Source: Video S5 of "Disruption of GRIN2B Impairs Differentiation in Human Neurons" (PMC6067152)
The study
The authors reprogram human skin fibroblasts into induced pluripotent stem cells, edit GRIN2B with CRISPR or use cells from a patient with a GRIN2B mutation, turn them into forebrain neural progenitors and neurons, and study their development and their response to the receptor agonist NMDA.

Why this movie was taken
It is one of a set filmed the same way in control, patient and two edited lines. This one shows the edited line called RD (reduced dosage), heterozygous for a frameshift in GRIN2B exon 11 with one functional copy left, after 21 days of differentiation. Cells are loaded with the calcium indicator Fluo4 (grey, brighter when calcium rises). Single panel, widefield microscope. By the methods, one picture every 400 ms for about 5 min, vehicle (culture medium) added at picture 120 and 2 µM NMDA at picture 240; video made at 20 fps. An "NMDA" label is printed in the last frame. How movie frames map to acquired pictures is not certain. No clock or scale bar is visible in the first and last frames.

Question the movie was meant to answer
What, if anything, happens to the calcium signal of these cells when vehicle or NMDA is applied, and in which cells?

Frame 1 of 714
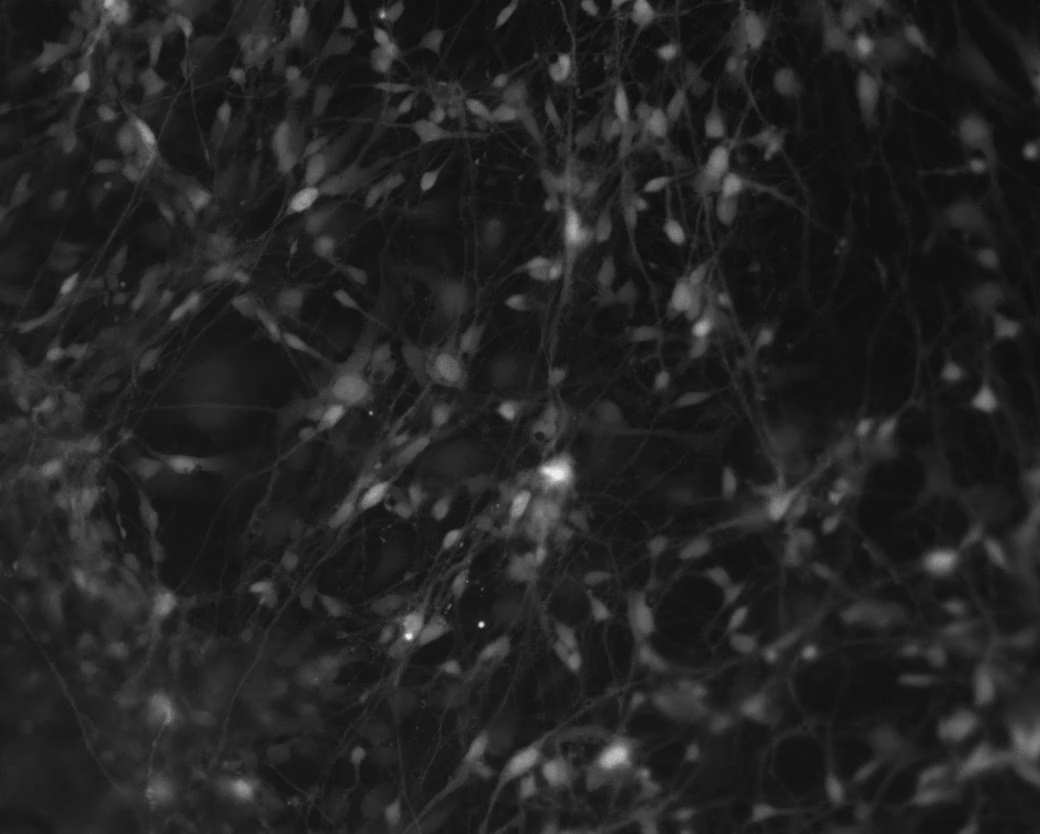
The culture is a young human forebrain network, 21 days into differentiation, in which immature neurons probably sit among remaining progenitors. Small spindle- or teardrop-shaped somata extend long, thin neurites that bundle and bridge cell-poor gaps, while other cells pile into clumps several layers deep. Broader, paler cells may be progenitors, but shape alone cannot settle that.

NMDA receptors pair GluN1 with GluN2 subunits, and GluN2B, encoded by GRIN2B, predominates early in forebrain development. When agonist and a co-agonist such as glycine are bound, the channel opens and admits calcium, although extracellular magnesium blocks it near resting voltage. Calcium can then rise further through voltage-gated channels and internal stores. RD cells keep one functional GRIN2B copy, so they probably assemble fewer GluN2B-containing receptors. Adding 2 µM NMDA asks whether enough receptors remain to raise calcium, and in which cells; vehicle controls for the disturbance of adding fluid.

By the protocol, the cells are now unstimulated. Fluo4 fills most somata at dim to moderate levels and faintly outlines neurites, consistent with resting calcium. The few brightest somata need not be active: dye loading, thickness, overlapping cells or poor health could each explain them, so only each cell's change over time will report a response.

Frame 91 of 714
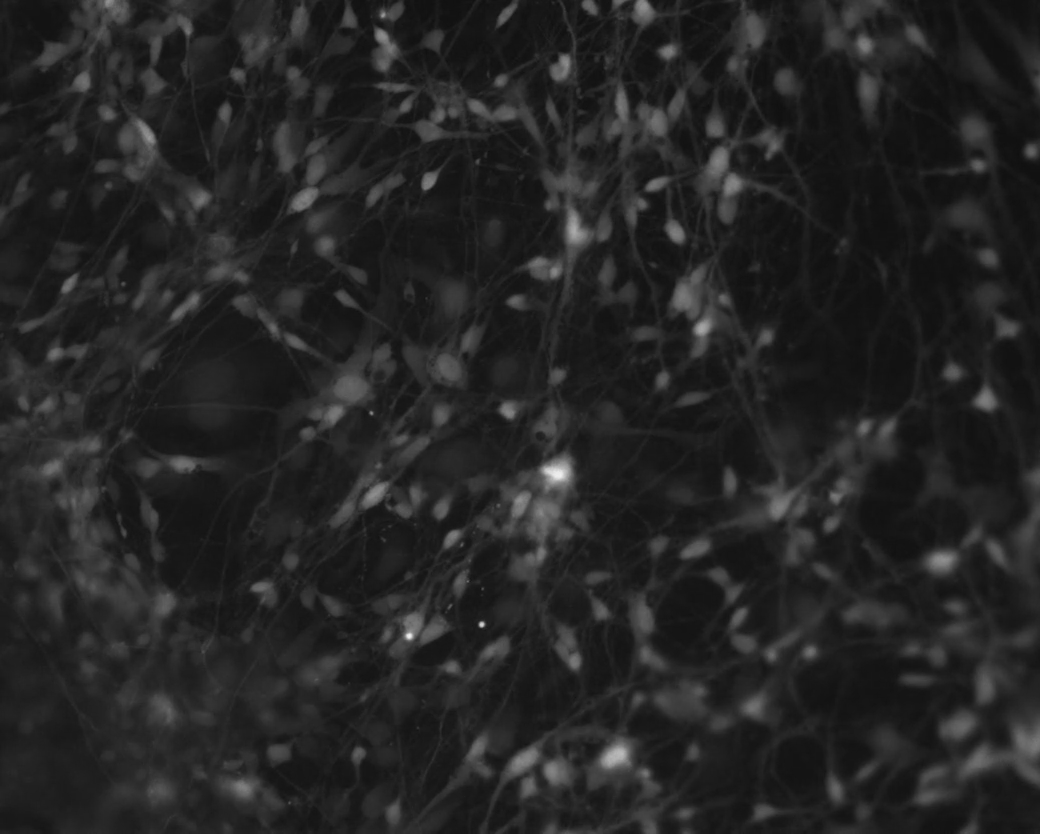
The network is already spontaneously active, cell by cell: most somata stay near resting calcium, but a minority rise and fall on their own. A spindle-shaped soma between the brightest clump and the sparse region gains roughly 40% within about 3 s, decays over some 10 to 15 s, and repeats this about 25 s later. A small soma at the edge of the thick clump pulses three times. If each movie frame is one acquired picture, these are about 36 s of baseline, before vehicle.

Neighbours do not join in and no wave crosses the culture, so the drive is probably internal to each cell, such as release from stores or slow entry through voltage-gated channels. Slow transients like these are known from other human stem-cell-derived neurons, where they depend on both external calcium and stores [PMC5671755].

Other changes are slower. In the thick clump beside the cell-poor gap a long neurite fades and several somata blur, which fits a focal shift; a bright spindle-shaped cell elsewhere dims steadily, perhaps as calcium settles.

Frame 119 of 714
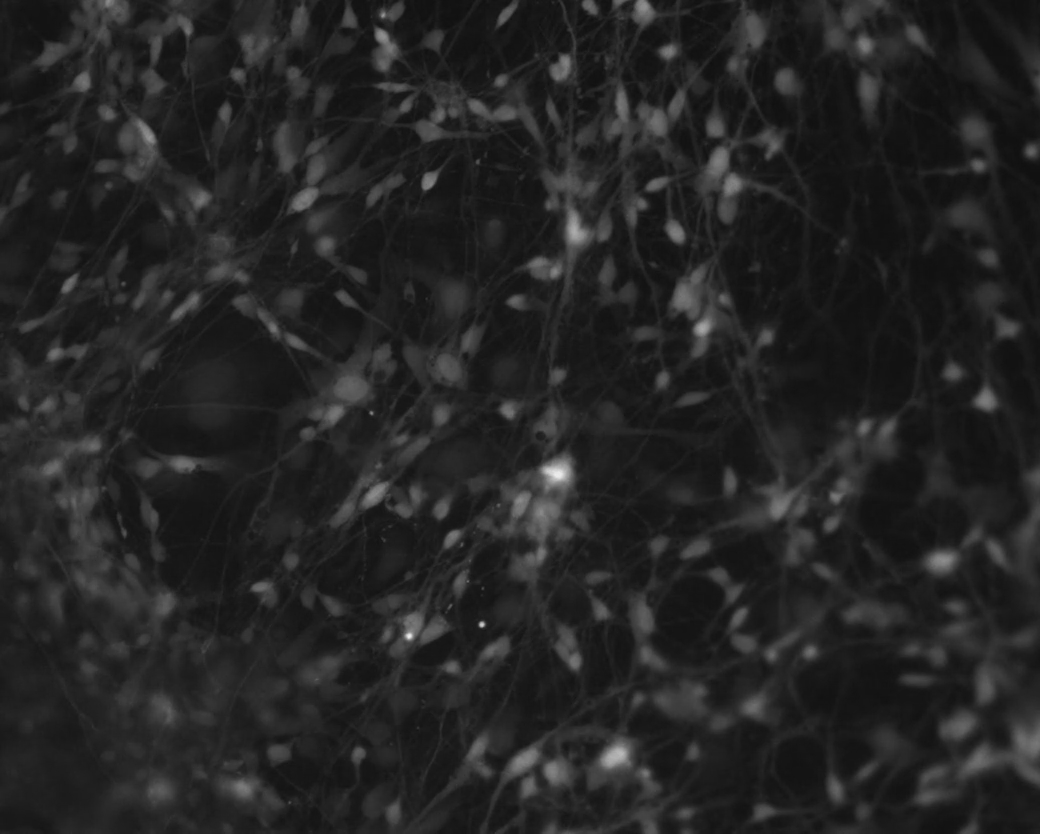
Single cells continue their own slow calcium transients through what is probably the last of the unstimulated period. A compact soma just above the brightest clump, bright at the start of this interval, dims by about 15% over roughly 11 s. It had been dimmer a few seconds earlier, so this is the falling phase of a transient: pumps and exchangers clearing calcium. The spindle-shaped soma near that clump decays in the same way, and a third soma, far from both, rises by about a third near the middle of the interval.

The cells do not fire together, and no rise spreads along neurites, which suggests that few working synapses link them yet. Seven hundred and fourteen pictures at 400 ms last about 4.8 min, close to the stated recording length, so one movie frame per picture is likely; vehicle should then arrive at about the next frame.

The brightest soma stays bright throughout, which favours heavy dye loading, thickness or sustained high calcium over repeated firing.

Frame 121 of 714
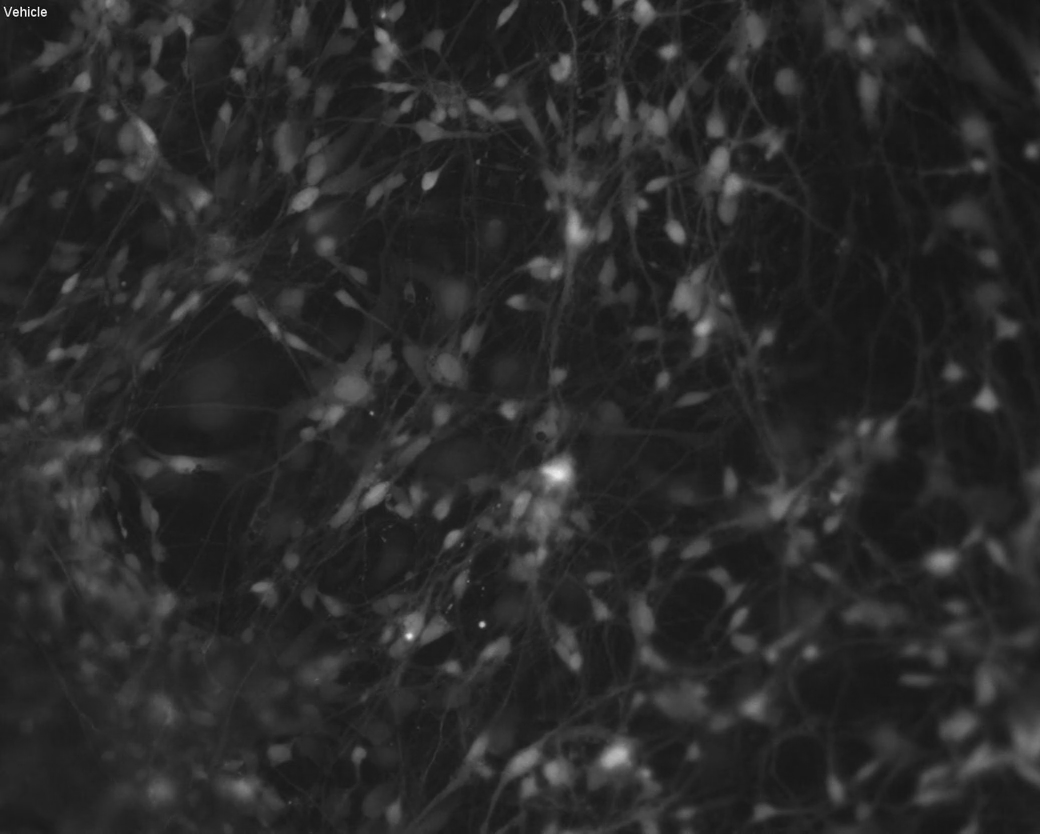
The culture has just received vehicle, and its cells do not answer at once. The printed "Vehicle" label appears right where the protocol places the addition, so one movie frame very probably equals one acquired picture, and NMDA should arrive near frame 240.

Across this step of about 0.8 s the whole field lightens by the same small amount, over empty gaps as much as over cells, while each soma keeps its signal above its surroundings. Calcium entry would raise cells and spare the gaps, so this is added haze, probably fluorescent medium or stray light during the addition.

Added medium could still act on the cells: flow can open stretch-sensitive channels or release ATP, and fresh medium can carry amino acids that activate receptors. Such effects need time for mixing and for calcium to build up, so the absence of an immediate rise does not yet show that vehicle is inert.

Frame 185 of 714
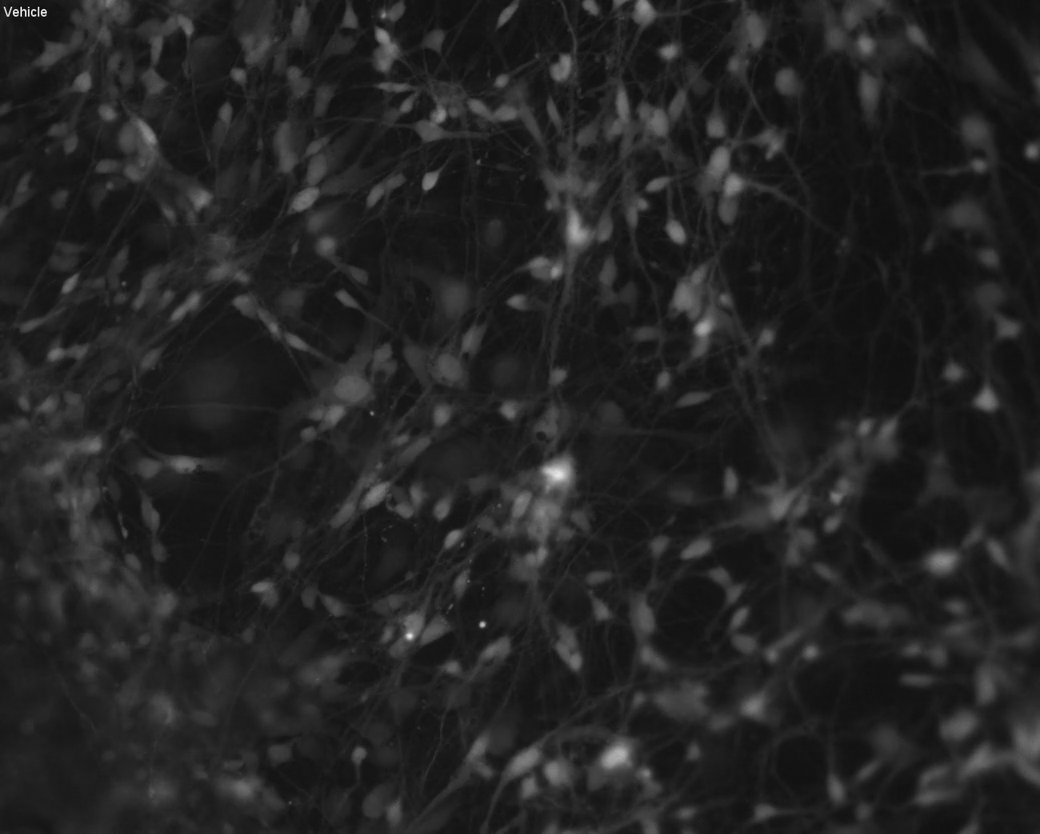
The network does not respond as a whole to about 26 s of vehicle, but single cells keep producing their own slow calcium transients. About 20 s after the addition, a rounded soma in the upper network gains more than half its signal within about 3 s, then begins to decay, and the spindle-shaped soma near the brightest clump makes another rise and fall like those before vehicle. Their neighbours stay steady. These events resemble baseline in size and slowness and are scattered in time, so spontaneous activity explains them better than the added medium does.

No group of somata brightens together, and no wave runs along the neurite bundles. A strong reaction to flow, such as calcium entry through stretch-sensitive channels or ATP release passing between cells, would probably have appeared within seconds. Any glutamate or glycine in the medium is perhaps too dilute, or magnesium still blocks most NMDA receptors.

The haze that arrived with vehicle clears over the gaps and cells alike, as expected if the medium mixes away or stray light is removed.

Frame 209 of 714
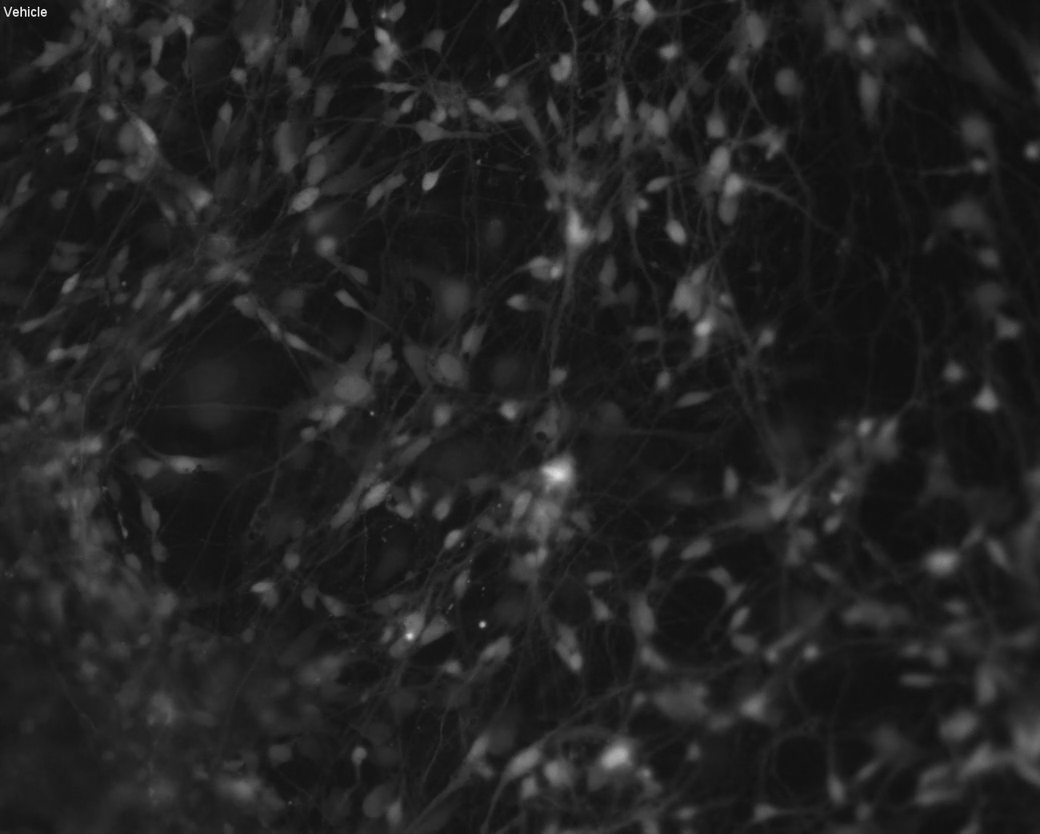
Most of the network is still near resting calcium about 36 s after vehicle, while a few cells continue their separate transients. Over these 10 s or so, the compact soma just above the brightest clump brightens again by about a fifth and starts to fade, much as it did before vehicle, and a soma in the cluster beside the sparse region is beginning a rise of its own. The spindle-shaped and rounded somata that rose earlier are meanwhile clearing their calcium.

The cells still do not rise together, and the isolated and gap-bridging cells show no shared brightening. This weakens the possibility of a delayed vehicle effect: the added medium has probably had time to mix, though mixing itself is not visible.

The thick clump beside the cell-poor gap now holds its signal almost exactly. The culture as a whole therefore offers a steady baseline for NMDA, due in about 12 s, against which a shared response would stand out from the one-cell events.

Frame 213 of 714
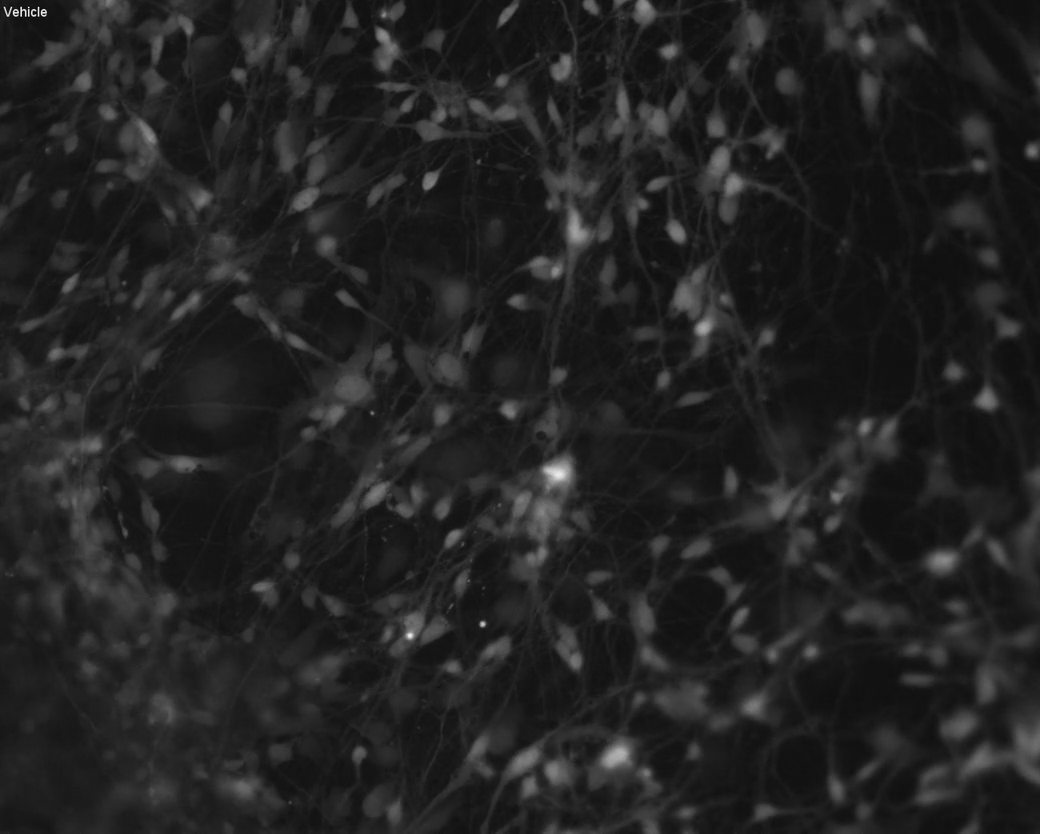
The network barely changes over these 1.6 s, about 37 s into vehicle: most cells stay near resting calcium, and somata and neurites keep the same Fluo4 signal relative to their neighbours. The few cells already part way through a slow transient, such as a soma in the cluster beside the sparse region, simply remain raised. Among the cells that ring the small gaps, the slight difference in sharpness is shared by neighbours and is no larger than frame-to-frame flicker.

The transients in this culture take seconds to build and ten or more to clear, so a sizeable one in progress cannot hide between these frames. No new one is obvious, which argues against strong shared activity in this brief window, though small events confined to neurites or synapses would escape this widefield view. NMDA is due in about 11 s.

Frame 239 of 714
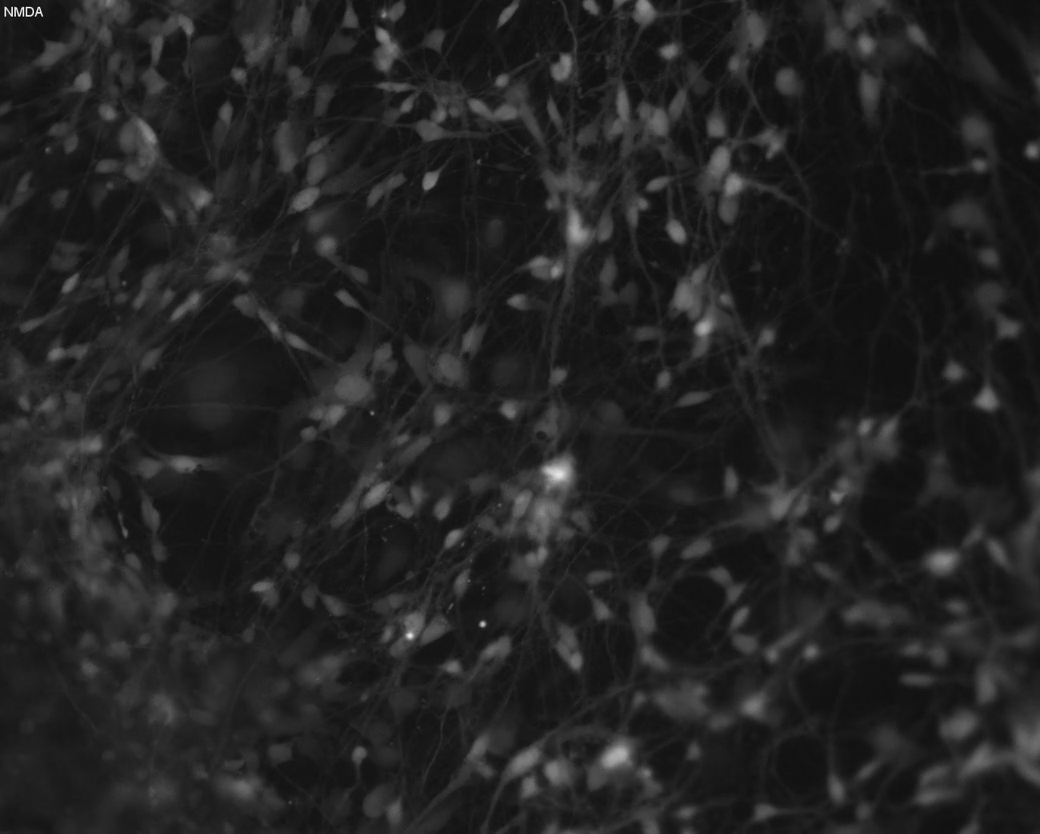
The network has just been given NMDA and has not yet responded. The label changed within the last 1.6 s or so, where the protocol places the addition, and most somata and neurites carry the same Fluo4 signal as before. The vehicle period therefore ends, after about 47 s, with scattered one-cell transients but no shared rise or spreading wave; the soma beside the sparse region that was raised earlier is settling back as its calcium is cleared. The small differences in the thick clump beside the cell-poor gap are no larger than flicker between frames.

This silence says little about the receptors yet. NMDA must first mix down to the cells, and calcium must then build up in the soma. In recombinant GluN1/GluN2B receptors, half-maximal activation takes roughly tens of micromolar NMDA, so 2 µM should open only a small fraction, with magnesium blocking many of those. A response may thus need enough receptors, or enough depolarisation, to recruit voltage-gated calcium channels, which the reduced GRIN2B dosage in RD cells could make harder.

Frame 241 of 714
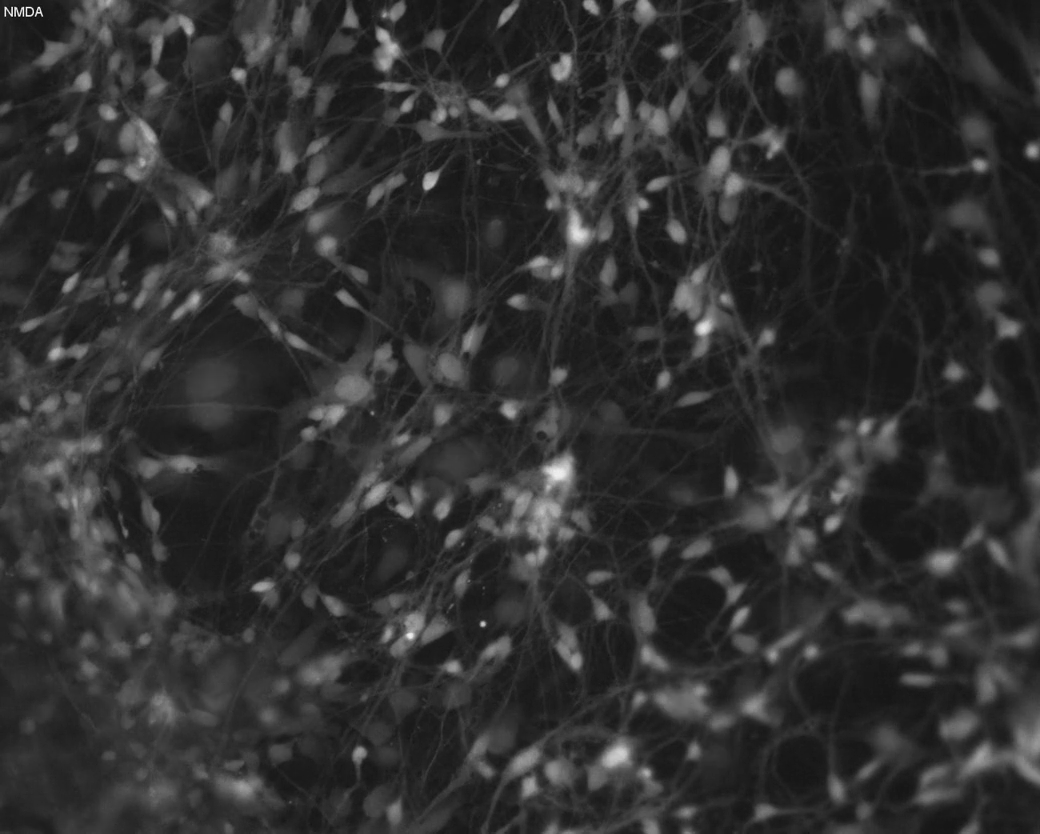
Calcium rises in nearly every cell at once: within about 0.8 s of the last quiet picture, the typical soma gains about half its resting Fluo4 signal, and most gain between a quarter and three quarters. Fine neurites stand out too. The broad, oval profiles in the large gap roughly double, and one above the cluster bordering the sparse region gains about 150%, more than most compact, spindle-shaped somata.

The rise is mainly in the cells rather than in the optics. A bright speck in a cell-free space keeps its brightness, a few cells barely change, and the others change by different amounts, whereas an illumination step would scale everything alike. A thin haze over empty areas, like that at vehicle, adds a little. Vehicle produced no such cellular jump.

NMDA receptors opening across the culture, with voltage-gated channels probably joining as cells depolarise, would fit. The suddenness is still striking, since mixing usually takes longer; a pause in recording during the addition could hide the start. The broad cells may be flat progenitors or glia-like cells, and could also respond to ATP released by flow.

